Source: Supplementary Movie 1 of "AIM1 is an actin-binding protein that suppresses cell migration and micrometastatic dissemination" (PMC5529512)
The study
The authors ask what AIM1, a protein whose function was unknown, does in prostate epithelium and prostate cancer. They lower its level with shRNA in cultured human cells and compare these with cells carrying a control shRNA in tests including cell shape, mechanics and movement.

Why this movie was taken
It is the control in a scratch (wound healing) assay; a companion movie shows AIM1 knockdown cells. RWPE-1 cells, a non-malignant, HPV-immortalized human prostate epithelial line, express a control shRNA. A near-confluent layer was deprived of serum, scratched, and given full growth medium. Single panel, greyscale transmitted light, no fluorescent marker; live-cell microscope, x20. The printed clock runs from about 0 to 23 h 30 min. The methods give one image per 10 min; distinct frames in this file appear about 30 min apart. The red bar is a scale bar, probably 100 µm (as in the matching figure), but its label is hard to read.

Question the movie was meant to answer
How do control cells bordering a scratch behave over about a day, and does the width of the gap change?

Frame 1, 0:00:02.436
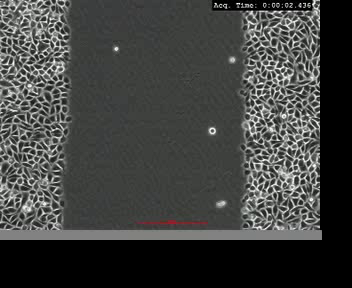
RWPE-1 prostate epithelial cells form an adherent sheet here, each cell tied to its neighbours by cadherin-based junctions and to the substrate by integrin adhesions, with the actomyosin cytoskeleton linking the two. In other epithelia, cells that lose neighbours on one side flatten, polarise toward the free space through Rac- and Arp2/3-driven lamellipodia, and pull followers along through their junctions. Growth factors in the restored medium should favour both this motility and proliferation, so any narrowing of the gap could mix migration with division, although serum deprivation probably limits division early on. With AIM1 expression left intact, this control shows how much of that response these cells mount, the baseline for the knockdown.

At the start, the sheet has been cut but has not visibly responded. Both sides remain packed with small polygonal and spindle-shaped cells outlined by phase halos, and the border cells are compact and rounded, without resolvable lamellipodia or leader cells; very thin protrusions could escape this contrast. The margins are nearly straight and the gap spans about 2.4 scale-bar lengths, roughly 240 µm if the bar is 100 µm. The few bright, round bodies in the gap are probably detached cells or remnants from the scratch.

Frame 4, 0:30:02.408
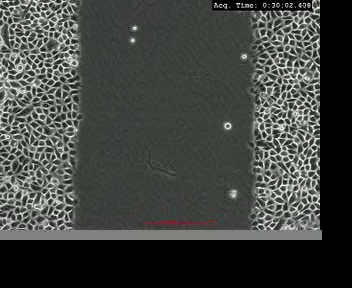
The sheet has not measurably closed the gap in its first half hour, but cells within it have changed shape. Both margins shift the same way, along with fixed marks on the bare substrate, so this is a shift of the field. The gap stays about 2.4 scale-bar lengths wide, and any true advance is at most a few micrometres.

Behind both margins, many angular or spindle-shaped cells now look more evenly polygonal, like cobblestones. This probably reflects actomyosin and junctional tension re-equilibrating after the cut, the return of growth factors, or recovery from handling; a focus change could exaggerate it. Border cells on the right margin look less like separate round beads and form a smoother rim, which may be early respreading, but no broad lamellipodia or leader cells are resolved. In other epithelia, a similar lag precedes sustained migration while edge cells rebuild adhesions and polarise.

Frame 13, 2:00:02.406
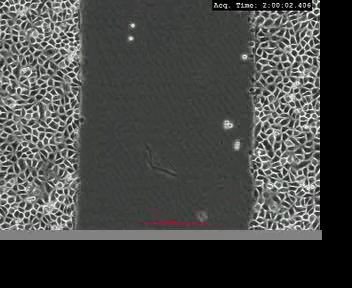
The border cells are probably starting to spread, but the sheet as a whole has barely advanced. Against the fixed marks on the bare substrate, each margin has moved inward by at most a few micrometres, close to measurement error, and the gap remains about 2.3 to 2.4 scale-bar lengths wide. Both margins now carry a more continuous, thin, pale rim. This may be flattened lamella pushed out by Rac- and Arp2/3-driven actin assembly, although a phase halo could contribute. The edge stays nearly straight, with no leader-cell fingers.

Behind it, cells keep changing shape while staying in a closed layer, so junctions are probably being remodelled under actomyosin tension. Polygonal and spindle shapes still coexist, which weakens my earlier idea of a lasting shift toward cobblestones.

The bare substrate already holds a cell. A bright round body comes to rest near the scale bar at about 1:30 and by 2:00 is a dim, flatter oval, as a floating cell would look when its integrins engage and it begins to spread. Elsewhere in the gap, one round cell became a lobed cluster between 1:00 and 1:30, perhaps by blebbing as it died or by joining floating cells. Another body drifts toward it, so it is loosely attached at most.

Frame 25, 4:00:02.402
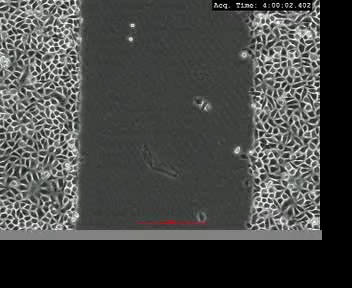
The sheet still is not closing the gap, although a few border cells may be making their first local protrusions. Measured against the fixed marks on the substrate, both margins are almost where they were at 2:00, and the gap is about 2.3 scale-bar lengths wide. From about 3:30, small dark, flat patches lie just ahead of the right margin, one running toward a bright body in the gap. These are probably thin lamellae or single cells spreading from the edge. No followers have moved up behind them.

Cells inside the sheet keep changing shape and apparent neighbours without opening holes, so motility and junction remodelling are active but not yet directed into the gap.

The lobed cluster shifted roughly 45 µm further into the gap between 2:30 and 3:30, about 30 µm of it in the last half hour, probably drifting rather than crawling. It then stayed put and lost its bright, rounded look. It has probably settled and begun to attach, so I was too quick to treat it as dying; a focus difference or cell breakdown could look similar.

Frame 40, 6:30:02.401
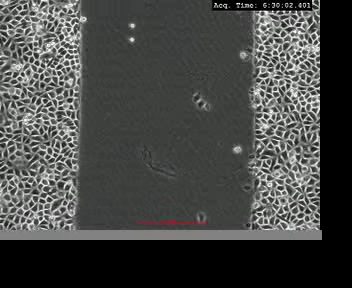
The sheet still holds its edge without advancing 6.5 h after the cut. Neither margin has measurably moved against the fixed marks on the substrate since 4:00, and the gap remains about 2.3 scale-bar lengths wide. The border cells stay small and tightly packed, so junctional cohesion and crowding probably still outweigh any protrusive drive.

Inside the left sheet, flat, dark areas several cells wide come and go. Those present at 4:00 shrink as smaller polygons and spindles converge on them, and by 6:00 to 6:30 another flat area, ringed by ordinary cells, has formed in the same layer. Neighbours are probably redistributing around cells that have spread thin or been lost. From about 5:00, more bright, rounded cells and clusters appear there. They could be mitotic or dying cells being extruded; no clear daughter pair is resolved, so I cannot count this as division.

The settled cluster in the gap now shows two or three dark bodies with distinct borders and stays put, supporting attachment. At the right margin, the process toward the bright body is gone, while a lower patch remains as a small oval cell; my suggestion of beginning protrusion is therefore weakened.

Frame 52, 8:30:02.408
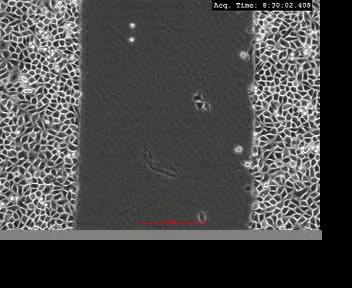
The sheet still holds its edge at 8.5 h: neither margin has measurably moved against the fixed marks on the substrate, and the gap stays about 2.3 scale-bar lengths wide. Small bulges of single border cells appear on the left margin without followers. On the right, a cell just outside the edge goes from dark and flat to bright and round, so local spreading there is not sustained.

The left layer closes over its large, flat area. At 7:30 that area is bounded by a smooth ring with neighbours arranged radially around it; by 8:00 it is much smaller, and by 8:30 ordinary polygons cover the site. Neighbours have probably converged on it by actomyosin contraction and spreading, so these cells fill space within the sheet far faster than they enter the free space beside it.

Division is now more plausible: a bright figure-eight body appears in the left sheet at 7:30 and an elongated bright one at 8:30, perhaps late mitoses, though neither can be followed to daughters.

In the gap, the settled cells stay put but become more angular, with pointed corners, as attached, spreading cells would. The bare substrate is therefore probably adhesive enough, which points to restraint within the sheet.

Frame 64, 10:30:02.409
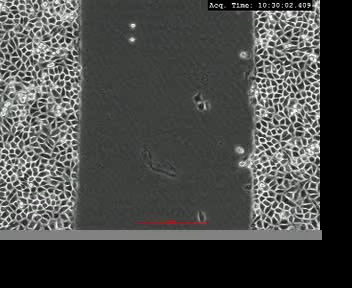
The sheet still does not close the gap at 10.5 h, though cells inside it remain active. Neither margin has measurably moved against the fixed marks, and the gap stays about 2.3 scale-bar lengths wide. On the right, one bright body shifts about 7 µm outward, with a small bulge of border cells behind it, but neighbours do not follow.

The evidence for division is stronger: the elongated bright body seen at 8:30 in the left sheet is succeeded nearby at 9:00 by two touching round cells, as expected for a mitotic cell and its daughters. The half-hour gap leaves their identity uncertain. From 10:00, bright rounded clusters enlarge nearby, while another bright body persists for an hour. Crowding-driven extrusion or death probably contributes, so not all of these cells are dividing.

The attached cells in the gap hold their ground. One becomes rounder while its neighbour keeps a pointed corner, and the area they cover hardly changes, so adhesion to the bare substrate is sustained. They do not crawl, however, so they show that the surface holds cells but not that it supports migration.

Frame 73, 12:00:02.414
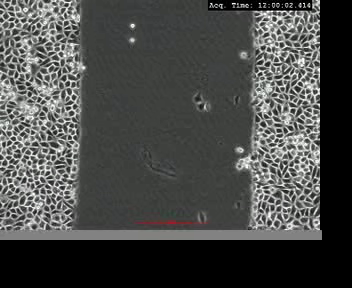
The sheet still does not close the gap at 12 h, but individual cells now appear to leave it. Two small, dark, flat cells at the right margin move outward and along the edge over 90 min, about 35 µm for the upper and 25 to 30 µm for the lower, if they are the same cells at each half hour. Both end clear of the border, while fixed marks stay put. Such speeds fit single epithelial cells crawling after loosening their junctions, though their shared direction leaves passive drift possible. No followers come with them, and the gap stays about 2.3 scale-bar lengths wide. If they crawl, the substrate does permit migration, which again favours restraint within the sheet.

Bright, rounded cells become more numerous in both layers, and some spill over the margins: a group on the right enlarges and a new body protrudes on the left. Several clusters persist for an hour or more, which suggests crowding, extrusion or death alongside any mitoses.

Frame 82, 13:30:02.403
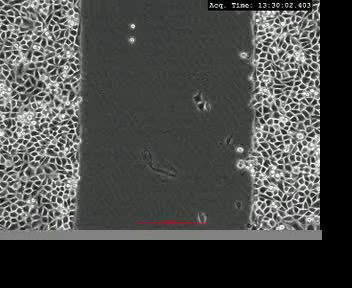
One border-derived cell now seems to be crawling by itself, while the sheet still does not follow. The upper of the two dark cells outside the right margin travels roughly 55 to 60 µm along the edge in 90 min and ends about 10 µm further from it, changing from slender to curved to angular on the way. The lower cell and the attached cells in the gap stay put. This weakens the passive-drift alternative I left open and supports actin-driven crawling on bare substrate, if it is the same cell at each half hour. The sheet's failure to advance, with the gap still about 2.3 scale-bar lengths wide, therefore probably reflects cohesion or weak collective polarisation rather than a non-permissive surface.

In the left sheet, cells keep remodelling shape and some bright clusters thin out, perhaps by shedding or respreading. The body protruding from its margin is gone by 12:30, and a small border-cell bulge appears lower down without followers.

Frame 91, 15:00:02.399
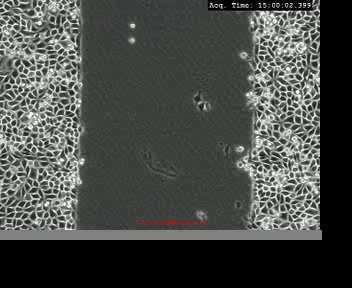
The strongest sign of division so far comes from a lone cell in the gap, near the scale bar, while the sheet itself still does not advance. The cell is oval and spread at 13:30, bright and compact at 14:00 and 14:30, then dimmer, broader and lobed at 15:00. That sequence fits mitotic rounding, in which adhesions retract and cortical actomyosin stiffens, followed by respreading, perhaps as two daughters. No clear boundary separates them, so blebbing or death remains possible.

The crawling cell outside the right margin slows sharply, covering only about 15 µm along the edge as it elongates again, so its motility is intermittent. The other attached cells stay put.

Both margins gain small, bright, rounded cells, but these vary between half hours and no followers accompany them, suggesting local rounding or extrusion rather than leader cells. Inside the left sheet, cells keep remodelling shape without opening holes. The gap is about 2.2 to 2.3 scale-bar lengths wide.

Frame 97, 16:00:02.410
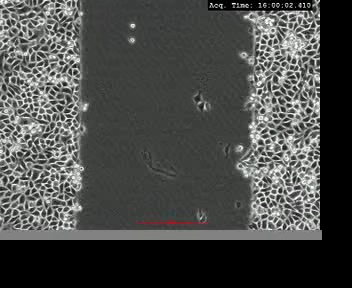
A small group of right-margin border cells now appears to be reaching outward together, the first local hint of collective protrusion. At 15:00 there is mainly a cluster of rounded cells beside the bright body. By 15:30, elongated cells or processes link its tip to the margin, and by 16:00 a smooth, taut-looking edge bounds a wedge with darker, flatter areas behind it. The tip stays about 18 µm out, so cells have filled in or stretched behind it rather than advanced it. Junctions and actomyosin tension probably hold the wedge together; whether it is a leader-follower group is uncertain.

The border is starting to cross the pale rim that had bounded it. Cells now lie beyond their earlier limit along about a third of the right margin and a sixth of the left, many of them bright and rounded, as crowding, extrusion or mitosis would produce. The effect on the gap is small: it narrows to about 2.2 scale-bar lengths.

The lone cell near the scale bar resolves into two dark parts with a bright border between them, strengthening division over death. The formerly crawling cell has stopped. A bright cluster also enlarges in the right sheet.

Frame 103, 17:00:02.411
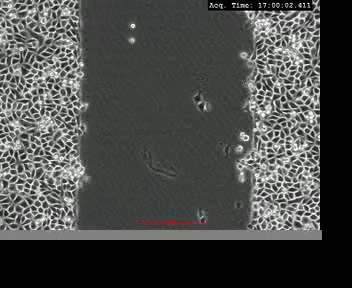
The small group at the right margin keeps its reach but loses its taut outline, while cells spread along more of the border. The wedge still has straight-edged processes at 16:30; by 17:00 the upper ones give way to small, irregular cells. The tip stays put, and short, dark cells still connect it to the border. Tension along the wedge's edge has probably relaxed as cells retracted or rearranged, without the group losing its foothold.

The border also appears to shed cells. Just above the wedge, a row of bright, rounded cells lines the margin at 16:30; at 17:00 most are gone, the rim there is smoother, and a cluster of round bodies sits roughly 10 µm outside. Loss of junctional and substrate adhesion would explain this, but the half-hour step cannot exclude floating cells landing there. Rounded cells also gather and bulge at the lower left margin.

Cells now lie beyond the earlier edge along nearly half of the right margin, and the gap is about 2.2 scale-bar lengths wide. The presumed daughter pair near the scale bar persists as two dark parts, the upper now slender, favouring division. The formerly crawling cell remains still.

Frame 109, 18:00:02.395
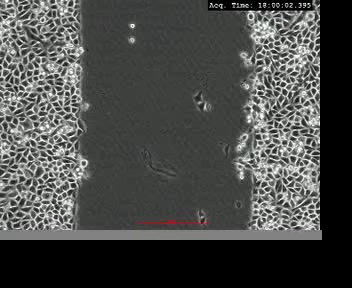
Individual border cells are protruding again, and the border keeps the ground it has gained outside the rim without the sheet moving as a whole. Midway along the left margin, a cell that was compact and partly rounded at 17:00 becomes a flat, dark wedge by 17:30 and keeps that shape at 18:00. It is probably respreading by Rac- and Arp2/3-driven actin assembly while held to the sheet; its neighbours do not follow.

At the right margin, elongated cells and a thin outer process again stretch between the wedge's tip and the border, though the tip has not advanced. The same bridge, shorter and more irregular, was there at 17:00, so this group changes shape over a lasting attachment.

Inside the left sheet, an oval cell enclosing two parallel parts at 17:30 resembles anaphase or telophase, but no daughters can be traced. The lower-left rounded cluster shrinks, leaving a large round border cell, perhaps mitotic, while more rounded bodies line the right margin. Cells now lie outside the earlier edge along about half of that margin. Division, crowding and shedding probably supply them, and the gap is about 2.2 scale-bar lengths wide.

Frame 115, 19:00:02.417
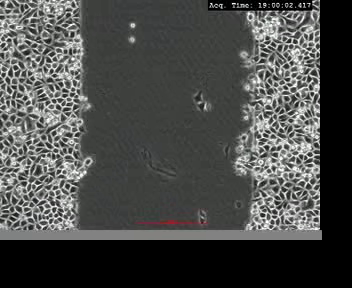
The border's protrusions change shape this hour, and several retract or round up, without the sheet following. The flat wedge midway along the left margin narrows to a point by 18:30 and leaves only a small tip at 19:00, beside a compact, rounded cell. Lamellar spreading there was probably reversed by actomyosin contraction and the pull of neighbouring junctions. At the right margin, the thin outermost process lasts until 18:30 and is gone at 19:00, when small, rounded cells crowd the tip. Behind them, spindle-shaped cells still bridge the tip to the border, so only the outer part has withdrawn.

The large round cell at the lower left moves about 5 µm outward by 18:30, then lengthens while a narrow base seems to tether it to the sheet. It has not visibly divided, so partial detachment now looks at least as likely as mitosis.

Inside the left sheet, spindle-shaped cells line up obliquely toward the retracted wedge, perhaps along local tension or a short stream of movement. The border makes no further measurable gain, leaving the gap about 2.2 scale-bar lengths wide.

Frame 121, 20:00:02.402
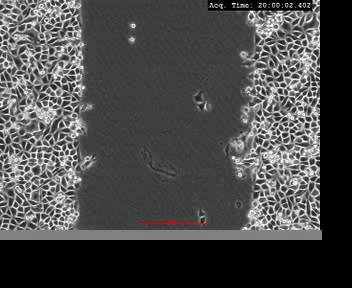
The border again reaches out locally without drawing the sheet forward, and the gap is about 2.2 scale-bar lengths wide. At the right margin, the bridge from the outer tip is short and crowded with rounded cells at 19:30. By 20:00, slender parallel cells span it, probably stretched by actomyosin tension between anchored cells and the sheet. Just above them, a rounded, granular cluster bulges roughly 5 to 10 µm further out, almost touching the stationary, formerly crawling cell. Its lobed surface suggests blebbing or extrusion more than lamellar crawling.

The large round cell at the lower left is still oval and tethered at 19:30, and by 20:00 an angular form with two elongated parts side by side has replaced it. Rounding for about 1.5 h followed by two parts favours division over the detachment I preferred, although the split itself falls between frames.

A bright, rounded cluster enlarges inside the left sheet, so crowding, death or mitosis continues there. The presumed daughter pair stays attached.

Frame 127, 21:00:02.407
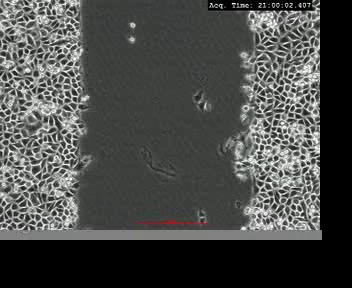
The right border group now extends its outer limit by about 7 to 10 µm, mostly by 20:30, and cells lie outside the earlier edge along about 60% of that margin. The gap has narrowed slightly, to between 2.1 and 2.2 scale-bar lengths, though the sheet behind does not move up as one. Elongated, flatter cells or processes join the rounded cluster toward the formerly crawling cell, which itself shifts about 7 µm outward and stays distinct just ahead of them. This looks more like spreading than the blebbing or extrusion I favoured at 20:00. Just below, the slender cells bridging the tip to the border persist at 20:30 and shorten somewhat by 21:00, so that attachment holds.

On the left margin, the lower angular group flattens: its darker part becomes a spindle whose broad base merges with the sheet, consistent with respreading. The middle one becomes clearly outlined, then a dark wedge with fine spikes, either filopodia or retraction fibres.

More rounded cells line the upper right margin. Inside the left sheet, a bright cluster spreads into a band beside a large, flat, ringed area, perhaps stretched or extruding cells.

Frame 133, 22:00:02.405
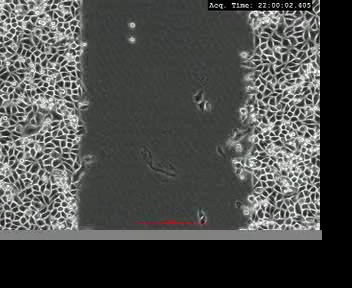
The border keeps probing and pulling back without recruiting the sheet, and the gap is between 2.1 and 2.2 scale-bar lengths wide at 22 h. At the right margin, the cells bridging the lower outer tip to the border draw out into straight, taut strands by 21:30, then shorten by 22:00 into more compact, rounded cells with a few strands still connecting them. Contraction by actomyosin probably shortens the bridge while the tip stays anchored. The dark outermost cell remains apart from the group as the cells between shorten.

On the left margin, the middle wedge shortens to a stub and its spikes vanish by 21:30. The lower spindle separates into an elongated cell lying along the edge and a paler outer body, suggesting two cells, or one shedding its outer part.

Inside the left sheet, the bright band breaks up and the ringed area becomes a smooth, dark patch. Neighbours have probably flattened over space left by extruded cells, though a small hole is possible.

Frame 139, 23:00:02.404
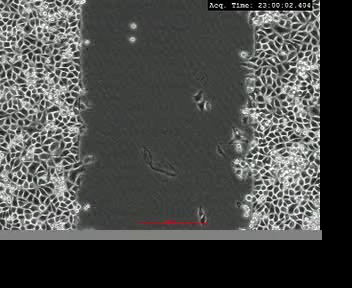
The sheet repairs and reshapes itself within half an hour yet still does not migrate into the gap, which is between 2.1 and 2.2 scale-bar lengths wide at 23 h. Inside the left layer, polygonal cells largely replace the smooth, dark patch by 22:30, and no opening remains at 23:00. Neighbours probably converged or retracted a thin lamella there, so the patch was transient whether it was a flattened cell or a small hole.

On the left margin, several border cells bow outward together beneath a thin, continuous rim at 22:30, then flatten back by 23:00, perhaps pulled in by junctional actomyosin. Lower down, an elongated process now links the pale outer body to the sheet, which weakens my suggestion of shedding.

At the right margin, rounded cells give way to angular, star-shaped ones, with a thin process reaching toward the outermost cell by 23:00. Bright, rounded clusters expand in both layers, consistent with crowding, extrusion or mitosis; none produces collective advance.

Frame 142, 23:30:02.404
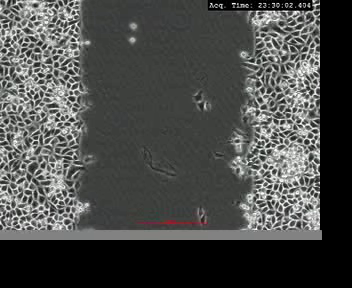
The sheet ends the recording active at its border but with little net advance: the gap is still between 2.1 and 2.2 scale-bar lengths wide after 23.5 h, about 10% narrower than at the start. The outermost cell beside the right margin turns from lying along the edge to pointing across it and shifts by roughly 8 µm, so it repolarises rather than leads. The thin process toward it is lost, while the border groups behind grow short, straight spikes, either filopodia or retraction fibres, without reaching further out.

On the left margin, the lower process shortens and its outer body is again barely joined to the sheet. Deeper in that layer, spindle-shaped cells now converge around one dark cell, perhaps pulled by local actomyosin tension or closing around an extrusion. The right sheet's bright cluster becomes a compact, rounded mound, which favours piling up or extrusion over a burst of mitoses.

Control cells can therefore crawl, stretch and probably divide here. These local activities have placed cells beyond the original edge along more than half of the right margin, yet they add only some 10 µm there and about 5 µm on the left, probably because cohesion or weak front polarity holds the layer; this movie cannot separate the two.

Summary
RWPE-1 cells form a sheet in which junctions and substrate adhesions, coupled by actomyosin, balance cohesion against protrusion. After the scratch, cells kept changing shape inside a closed layer and covered a flat area within it between 7:30 and 8:30, but both margins held nearly straight through 10:30. Other cells showed that attachment and movement were possible in the gap. A floating cell settled near the scale bar by 2:00 and a cluster by about 4:00, and both stayed. Between 10:30 and 13:30, small cells left the right margin, and one apparently crawled 55 to 60 µm along it in 90 min. The lone settled cell rounded at 14:00 and was two parts by 16:00, probably a division.

From about 15:00, border cells crossed the pale rim at more and more sites. By 18:00 they lay beyond it along about half of the right margin, changing shape and stretching but mostly keeping their foothold, and by 23:30 along a third of the left. Bright, rounded cells accumulated in both layers, and a mound formed in the right sheet, consistent with crowding, extrusion or mitosis. Cohesion, weak front polarity or an obstacle left by the scratch could each explain the restraint.

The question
Bordering control cells stay largely in place for 23.5 h. They change shape, round up, protrude and occasionally separate, mostly after 10:30, but do not migrate as a sheet. The mean gap narrows by about 10%, from roughly 2.4 to between 2.1 and 2.2 scale-bar lengths (about 20 µm if the bar is 100 µm). A few micrometres of this come in the first 2 to 4 h, then nothing measurable until about 13:30, then a slow gain that is larger on the right. The early sideways shift belongs to the field. For this field, the movie answers clearly: very little closure. In the single companion field of AIM1-knockdown cells, the scratch, narrower at the start, shrank from the first hours and was almost closed by about 18 h. That fits a report that AIM1 binds actin and that its loss raises traction and migration [PMC6320856], but one field each cannot show how variable the response is, and this movie cannot show why the control sheet stays.

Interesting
1. A thin, pale line follows both margins from about 2:00 to the end, and cells later cross it with the line still straight behind them. The companion knockdown margins show no such lasting straight line and soon become ragged. It could be a lamella or actin cable, or a matrix or plastic ridge left by the scratch; scratching is known to damage matrix [PMC12731330]. A ridge would weaken my cohesion argument. The line is clear, though halo may contribute; its identity is uncertain. Phalloidin, phospho-myosin and laminin staining, plus a removable-barrier gap, would separate these.

2. Rounded cells build a mound in the right sheet by 23:30. Bright, rounded areas grow from about 2% of both layers at 0:30 to 20 to 35%, while the spacing of the flat cells between them stays about the same. Surplus cells may therefore leave the flat layer rather than compress it; in other epithelia, crowding triggers live-cell extrusion [PMC12571905]. I am confident of the accumulation, but only moderately of its cause. Nuclear, phospho-histone H3 and cleaved caspase-3 labels with z-stacks would test it.

3. The right border's outgrowths persist yet scarcely advance. From 15:30, one wedge keeps bridging cells between its tip and the sheet for about 7 h, lengthening and shortening, while its tip stays roughly 18 µm out. Protrusion may be countered by contractility or by missing followers. I am sure of the persistence, but half-hour steps hide whether the same cells stay. Minute-scale actin and paxillin imaging with mild ROCK inhibition would test whether retraction limits advance.

